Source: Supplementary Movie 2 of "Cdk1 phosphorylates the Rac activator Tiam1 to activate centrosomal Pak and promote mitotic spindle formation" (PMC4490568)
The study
The authors use cultured MDCK II cells (dog kidney epithelial line) to test how the Rac activator Tiam1 and the kinases Pak1 and Pak2 take part in mitosis, and whether reducing them alters the response to inhibitors of Eg5, a microtubule motor needed for centrosome separation.

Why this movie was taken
It is one of a set of four live-imaging examples (non-targeting control, Pak1, Pak2 and Tiam1 siRNA). This cell was transfected with Pak1 siRNA (oligo #1) for 2 days, then treated with the Eg5 inhibitor monastrol at an intermediate dose (25 µM) before imaging. Left panel: alpha-tubulin-RFP (microtubules), grey. Middle: histone-2B-GFP (chromatin), grey. Right: merge, with tubulin shown green and histone blue. Time-lapse confocal, 40x water lens, one frame every 5 min; the printed clock (h:min) runs from -00:55 to 02:45. The paper does not say what event is time zero. No scale bar is given.

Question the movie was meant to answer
How do the chromosomes and microtubules of a Pak1-depleted cell behave over time in monastrol, and what mitotic stage, if any, does the cell reach?

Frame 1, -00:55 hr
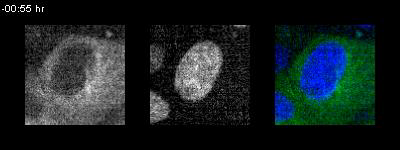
This is an MDCK II kidney epithelial cell, with H2B-GFP marking its chromatin and alpha-tubulin-RFP its microtubules. To divide, such a cell condenses its duplicated chromosomes and moves its two centrosomes apart to build a bipolar spindle. Eg5, a four-headed kinesin, drives much of that separation by crosslinking antiparallel microtubules and sliding them apart. When Eg5 is strongly inhibited, the centrosomes typically stay together, forming a monopolar spindle with chromosomes around it, and the spindle checkpoint delays anaphase. Earlier work in MDCK cells suggests that Tiam1-Rac signalling opposes Eg5-driven separation; Pak kinases, which are Rac effectors, could carry that signal. The test is whether a cell depleted of Pak1 can still become bipolar when monastrol only partly weakens Eg5.

For now the cell is in interphase, probably G2 or at most very early prophase, given that the movie follows it toward mitosis. Its chromatin fills a smooth oval nucleus with finely mottled texture and no distinct chromosomes, and tubulin is excluded from that space, so the nuclear envelope is still a barrier. Microtubules spread through the cytoplasm, denser around the nucleus, with no spindle. A brighter tubulin patch against one side of the nucleus may be the centrosome region, but one or two centrosomes cannot be resolved.

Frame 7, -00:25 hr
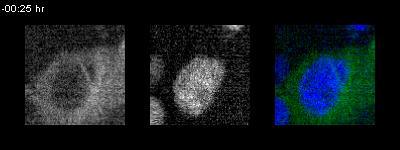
The cell is still preparing for mitosis, and its nuclear envelope is still a barrier. Tubulin stays out of most of the nuclear space, and H2B shows only fine mottling with no condensed chromosome threads, so prophase is not yet clear.

What changes is the nucleus's relation to the microtubules. Its outline loses the smooth oval form and becomes broader, with a shoulder on the side of the tubulin-rich patch. By -00:25 a thin curved line of tubulin crosses the chromatin there, partly setting off a small lobe. The microtubules probably occupy a groove in the envelope. In other cells, envelope-bound dynein pulls on centrosomal microtubules before envelope breakdown, creating such folds and later helping to tear the envelope. A bundle passing just above or below the nucleus could look similar.

The patch brightens at times, notably at -00:30, but does not resolve into two separating asters, so centrosome separation cannot be judged yet.

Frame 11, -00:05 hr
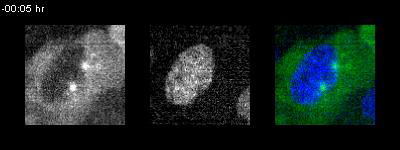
The cell has entered prophase, and its two centrosomes are becoming strong microtubule organisers. Tubulin stays diffuse beside the nucleus until -00:15, resolves into two weak foci by -00:10, and forms two compact bright asters by -00:05. At mitotic entry, centrosomes typically recruit more gamma-tubulin under Plk1 and Aurora A control and nucleate more microtubules, the likely cause here, although a change in focal plane may exaggerate the jump.

The centrosomes lie along the same side of the nucleus and are moving apart. Their spacing grows by about half in 5 minutes, from roughly a quarter of the nuclear length at -00:10 to a little over a third at -00:05, so this Pak1-depleted cell is separating its centrosomes in partial monastrol. Residual Eg5 or envelope-bound dynein could supply the force; one cell cannot show whether Pak1 loss helped.

H2B becomes coarser and clumpier by -00:05, consistent with condensation, while tubulin exclusion indicates a largely intact envelope. The earlier groove faded by -00:15, so it was transient or an overlying bundle, though the lower aster now sits against a flattened nuclear edge.

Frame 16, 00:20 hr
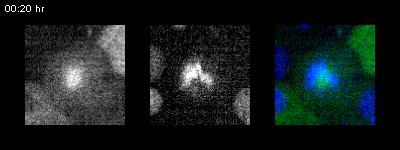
The cell enters prometaphase, and the centrosomes that moved apart in prophase draw back toward each other. The asters separate further until 00:05, when they lie about two-thirds of a nuclear length apart, each beside an indented nuclear edge. By 00:10 the envelope has broken down: tubulin invades the former nuclear space, microtubules extend between the asters, and H2B resolves into thick condensed clumps. The asters are already about a fifth closer together, and within the next 5 minutes they give way to one compact, slightly elongated tubulin mass. Chromosomes partly surround it, and by 00:20 they form a tighter chevron around the same single focus.

Whether the poles actually meet is unresolved. They may collapse to a monopolar spindle: envelope breakdown removes the surface on which dynein can hold centrosomes apart, and with Eg5 weakened, inward forces, probably from minus-end-directed motors such as HSET or dynein, could win. Equally, this could be a short bipolar spindle tipped in depth. In the set's Pak2-depleted cell at the same dose, pole spacing falls by more than half within 5 minutes after breakdown, yet two poles persist. The non-targeting control differs earlier, entering mitosis with only one resolved tubulin focus.

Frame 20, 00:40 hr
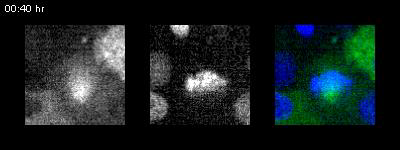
The chromosomes are gathering into a plate-like band and the main microtubule focus comes to lie on one side of it, so the cell is still in prometaphase with a lopsided spindle. The chevron of H2B opens into a cap around the tubulin focus at 00:25, flattens from 00:30, and by 00:40 is a wider, irregular band, about twice as long as it is broad. The tubulin focus keeps nearly the same size but shifts from among the chromosomes to one face of the band, with a fainter trail of tubulin running through the chromosomes to the other face.

That trail could be the other half of a bipolar spindle, with its second pole weak or out of focus. Residual Eg5, or Kif15, which can help slide microtubules apart when Eg5 is weakened, could be pushing the poles apart, while kinetochore attachments and chromosome-arm motors align the chromosomes. A monopolar spindle with its chromosomes displaced to one side and seen edge-on would look similar, and no second focus is resolved. The non-targeting control looks different by this stage: its chromosomes form a ring around one focus rather than a band. The chromatin has not split, so anaphase has not begun.

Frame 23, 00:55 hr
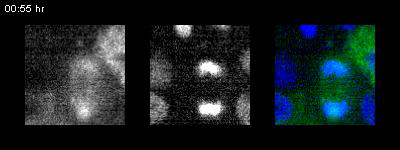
The cell has become bipolar and entered anaphase, so partial Eg5 inhibition did not block division. At 00:45 the chromosomes still bend around one dominant microtubule focus, so the band at 00:40 was not yet a settled metaphase plate. By 00:50 H2B is a denser, more compact mass and the tubulin body has lengthened by about half, extending to both sides of it and brighter on one: a short, uneven bipolar spindle. Within 5 minutes the chromatin splits into two well-separated, similar-sized sets, with no lagging chromosome resolved. Each set now has a tubulin focus on its outer, poleward side, one stronger than the other, so two poles are visible.

Such a split implies that sister kinetochores were attached to opposite poles and the spindle checkpoint was satisfied, freeing APC/C to trigger separase and cohesin cleavage. The faint tubulin between the sets is consistent with a midzone.

The single mass seen since 00:15 was therefore either a collapse that was reversed, probably by residual Eg5 or Kif15, or a short bipolar spindle whose poles were not resolved. Anaphase came about 45 minutes after envelope breakdown. The set's non-targeting control cell, at the same dose, stays in mitosis with chromosomes ringed around one focus.

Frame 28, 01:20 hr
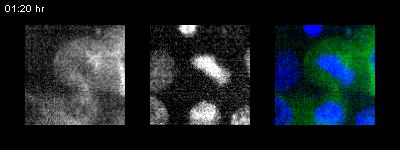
The cell is completing mitotic exit, and two daughters are re-forming as their chromatin decondenses. Between 00:55 and 01:00 the bright tubulin near the spindle poles disperses. This fits spindle disassembly as Cdk1 activity falls and centrosomes lose mitotic nucleating capacity, though a focal shift may add to the abruptness.

From 01:05 tubulin increasingly outlines two cell bodies, and by 01:15–01:20 a narrow tubulin-containing neck appears to join them. Cytokinesis has therefore probably furrowed the cell down to an intercellular bridge, but without a membrane marker neither full closure nor abscission can be judged. In the same minutes a tubulin-rich patch builds up on the side of one daughter's chromatin facing away from its sister, the side where its spindle pole lay. The interphase array is probably regrowing there, perhaps from the centrosome.

The compact H2B masses become larger and dimmer. One rounds into a mottled nucleus by 01:15, though part of it may lie out of view, while its sister stretches into an elongated, oblique shape about twice as long as wide, perhaps flattened or seen edge-on. Tubulin becomes weaker over the elongated chromatin by 01:15, suggesting that its envelope is re-forming; in the rounder daughter this is not yet clear. No chromatin bridge or micronucleus is resolved, so segregation looks grossly successful despite monastrol.

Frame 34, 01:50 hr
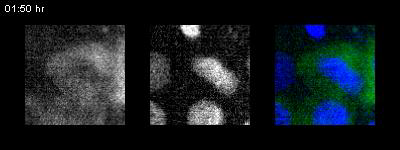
The two daughters are moving from telophase into early G1, rebuilding interphase nuclei and spreading out again. Both H2B masses dim and become finely mottled. The elongated nucleus grows in area by roughly a third between 01:20 and 01:50; its sister, partly out of view, is visibly rounder throughout. By 01:40 tubulin is clearly reduced over the elongated nucleus, strengthening the case for a re-formed envelope. Nuclear import through new pores, with chromatin decompaction, probably drives this swelling.

The elongated nucleus broadens but keeps its oblique shape, still about twice as long as wide, so confinement by a flattening cell may contribute as well as viewing angle. The tubulin-rich patch on its side facing away from the sister persists and spreads along the nucleus, consistent with a regrowing interphase array.

The neck of tubulin between the daughters, still distinct at 01:25, blurs as the cytoplasm around it widens. A small tubulin-rich streak between the nuclei at 01:40–01:45 could be remaining bridge microtubules or interphase regrowth; it is no longer distinct by 01:50, which does not establish abscission. The nuclei stay separate, with no sign of re-fusion into one binucleate cell.

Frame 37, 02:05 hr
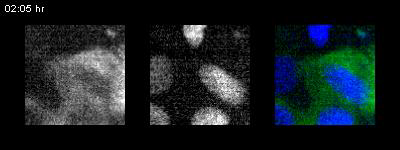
The daughters remain in early G1, and the main progress is in the slower one, whose nucleus is maturing. Its H2B outline changes from an uneven bar to a smoother, slightly broader ellipse by 02:05, still about twice as long as wide, with finely mottled chromatin and a tubulin-poor area over it. This supports a sealed, import-competent envelope; its area rises only slightly, so the fast post-mitotic swelling is levelling off. Its persistent elongation now looks more like a real nuclear shape, perhaps imposed by the spreading cell, than delayed decondensation.

Tubulin remains denser on the side of this nucleus facing away from its sister, as it has since the end of cytokinesis, and from 02:00 this region forms a broader cap ending at a sharper cell margin. It is probably the regrown interphase array, possibly around the centrosome, but no focus is resolved, and cell thickness or focus could contribute.

The daughter nuclei and their neighbours shift the same way, but the slower nucleus moves roughly twice as far as the neighbours. Monolayer or stage drift therefore explains only part of it; this nucleus also shifts toward its sister. The nuclei stay distinct; abscission remains unresolved.

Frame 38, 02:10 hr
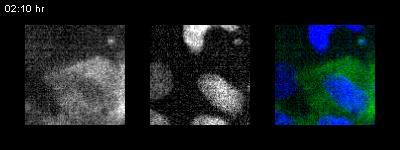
The daughters stay in early G1, with no new cell-cycle step in these 5 minutes. The more visible daughter's nucleus remains a smooth, finely mottled ellipse with tubulin still reduced over it, which fits an intact envelope. It becomes slightly less elongated, from about 2.0 to 1.8 times as long as wide, without a measurable gain in area, so its shape may be relaxing rather than the nucleus growing.

Tubulin on the side facing away from the sister still forms a cap, and its margin now tapers further along the cell's flank. The cell may be spreading, with interphase microtubules extending into the widening cytoplasm, but a change in focus could also sharpen this edge. No centrosomal focus is resolved.

Both daughters and the surrounding nuclei jump the same way by similar amounts, so this step is mostly monolayer or stage drift. It carries the sister nucleus further out of view, making abscission harder to judge. It also reveals more of a neighbour on the far side, whose bright H2B is curved or lobed; its history is unseen, so this cannot be assigned to failed division or treatment.

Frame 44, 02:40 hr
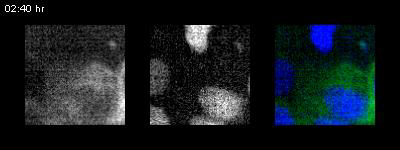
Both daughters are still in early G1, and the slower one now loses much of the elongated nuclear shape it kept after telophase. Its H2B outline goes from an oblique ellipse, about 1.8 times as long as wide at 02:10, to a rounder oval, about 1.4 times by 02:30–02:35, and its chromatin stays finely mottled. The long axis shortens while the short axis widens and the projected area stays nearly constant. The nucleus is therefore changing shape rather than swelling, probably because the cell confines it less as it spreads or because the nucleus rotates; renewed import-driven growth is not needed to explain it.

This nucleus also shifts toward its sister while the neighbours stay nearly still, so drift does not explain the motion. More tubulin-containing cytoplasm now lies between it and the far cell margin, consistent with nuclear repositioning within the cell or a change in cell shape. The tubulin cap brightens briefly at 02:20 and then weakens, without a resolved focus. The tapered flank seen at 02:10 is gone by 02:15, so it was not sustained spreading.

By 02:40 the sisters' nuclei nearly touch, but a dim line still marks the boundary between them. Most of the sister is out of view, so abscission stays unresolved.

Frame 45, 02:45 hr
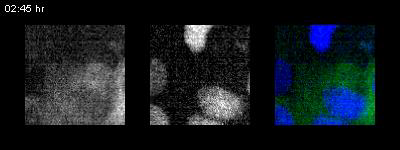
The daughters remain in early G1 and take no new step in these last 5 minutes. The visible nucleus stays a broad, finely mottled oval with tubulin reduced over it, so its rounder shape persists and its envelope is probably intact. Tubulin beside it is diffuse and slightly weaker, with no focus resolved, a difference too small to show microtubule loss. This nucleus and its neighbours shift slightly the same way, consistent with drift. The sister is still mostly out of view, so the movie ends without showing abscission.

Overall, this Pak1-depleted cell separated its centrosomes in prophase, drew them together into one unresolved microtubule mass after envelope breakdown, then divided into two sets of chromatin that formed separate nuclei. Monastrol at this dose therefore did not hold it in mitosis. The set's non-targeting control cell, at the same dose, was still in mitosis at 07:30 with chromosomes around a single focus. The contrast fits Pak1 loss easing the need for Eg5, but it rests on one cell of each kind, and chance differences in residual Eg5 activity could also explain it; counts over many cells must decide.

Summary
A dividing MDCK cell must separate its centrosomes, largely through Eg5 sliding antiparallel microtubules, then attach sister chromatids to opposite poles before the checkpoint permits anaphase. This Pak1-depleted cell, with Eg5 partly inhibited by monastrol, began with an intact interphase nucleus (-00:55). By -00:05 it was in prophase, with two tubulin asters beside the nucleus; their spacing grew from about a quarter of the nuclear length at -00:10 to two-thirds at 00:05. The envelope had broken down by 00:10, when the asters were already closer together. Within 5 minutes they gave way to one compact tubulin mass, with chromosomes in a chevron around it at 00:20: either a collapse to monopolarity or a short, tilted bipolar spindle. The chromosomes then gathered into a band with the tubulin focus on one side (00:40), tubulin extended to both sides of the chromatin (00:50), and two similar sets had separated by 00:55. Two cell bodies with a connecting neck appeared by 01:15–01:20, and separate nuclei decondensed into early G1 by 02:45. Residual Eg5, dynein or Kif15 probably supplied the separating forces; the movie labels none of them.

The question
The cell reaches anaphase and exits mitosis, forming two daughter nuclei. Its centrosomes separate in prophase (-00:10 to 00:05), its microtubules then form one mass with chromosomes around it (00:15–00:25), and a short, uneven bipolar spindle precedes chromatid separation (00:50–00:55), about 45 minutes after envelope breakdown. Tubulin exclusion marks a re-forming nucleus from about 01:15. The movie answers clearly for stage reached, but only partly for spindle behaviour, because a tilted bipolar spindle could mimic the collapse. Abscission is not shown. The set's non-targeting control cell, at the same dose, enters mitosis with one resolved tubulin focus, rings its chromosomes around it and is still in mitosis at 07:30; the Pak2- and Tiam1-depleted cells divide. That contrast fits Pak1 loss enabling division, but single examples without a measure of knockdown cannot establish it.

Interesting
First, the poles separate before envelope breakdown, then draw inward into one mass, and two poles are visible again by anaphase. This could mean that nuclear-envelope dynein maintains prophase spacing, while the later spindle relies on weakened Eg5 or Kif15, as reported for HeLa cells that live without Eg5 activity (PMC5509784). The inward movement is fairly certain; full collapse is not, because the Pak2-depleted cell's poles also close by more than half after breakdown and stay distinct. Z-stacks with a centrosome marker, plus dynein or Kif15 depletion, would test this.

Second, a tubulin line crosses the chromatin around -00:25, beside a small nuclear lobe, and fades by -00:15, before clear condensation. Microtubule motors may be deforming the envelope early. Tubulin lines also cross the nuclei of the Pak2- and Tiam1-depleted cells before breakdown. Confidence is low, since an overlying bundle is possible. A lamin or nuclear-pore marker with dynein inhibition would tell.

Third, one daughter nucleus is already rounder by about 01:15, while its sister stays about twice as long as wide until about 02:00, then rounds to about 1.4 by 02:35 with little change in area. Rounding without growth points to relaxed confinement, unequal spreading or nuclear rotation more than to import. The shape difference is fairly certain, though viewing angle contributes and the sister is partly out of view; its cause is unknown. Three-dimensional nuclear volumes, an import reporter and a membrane marker, compared across control and Pak1-depleted cells, would separate these.

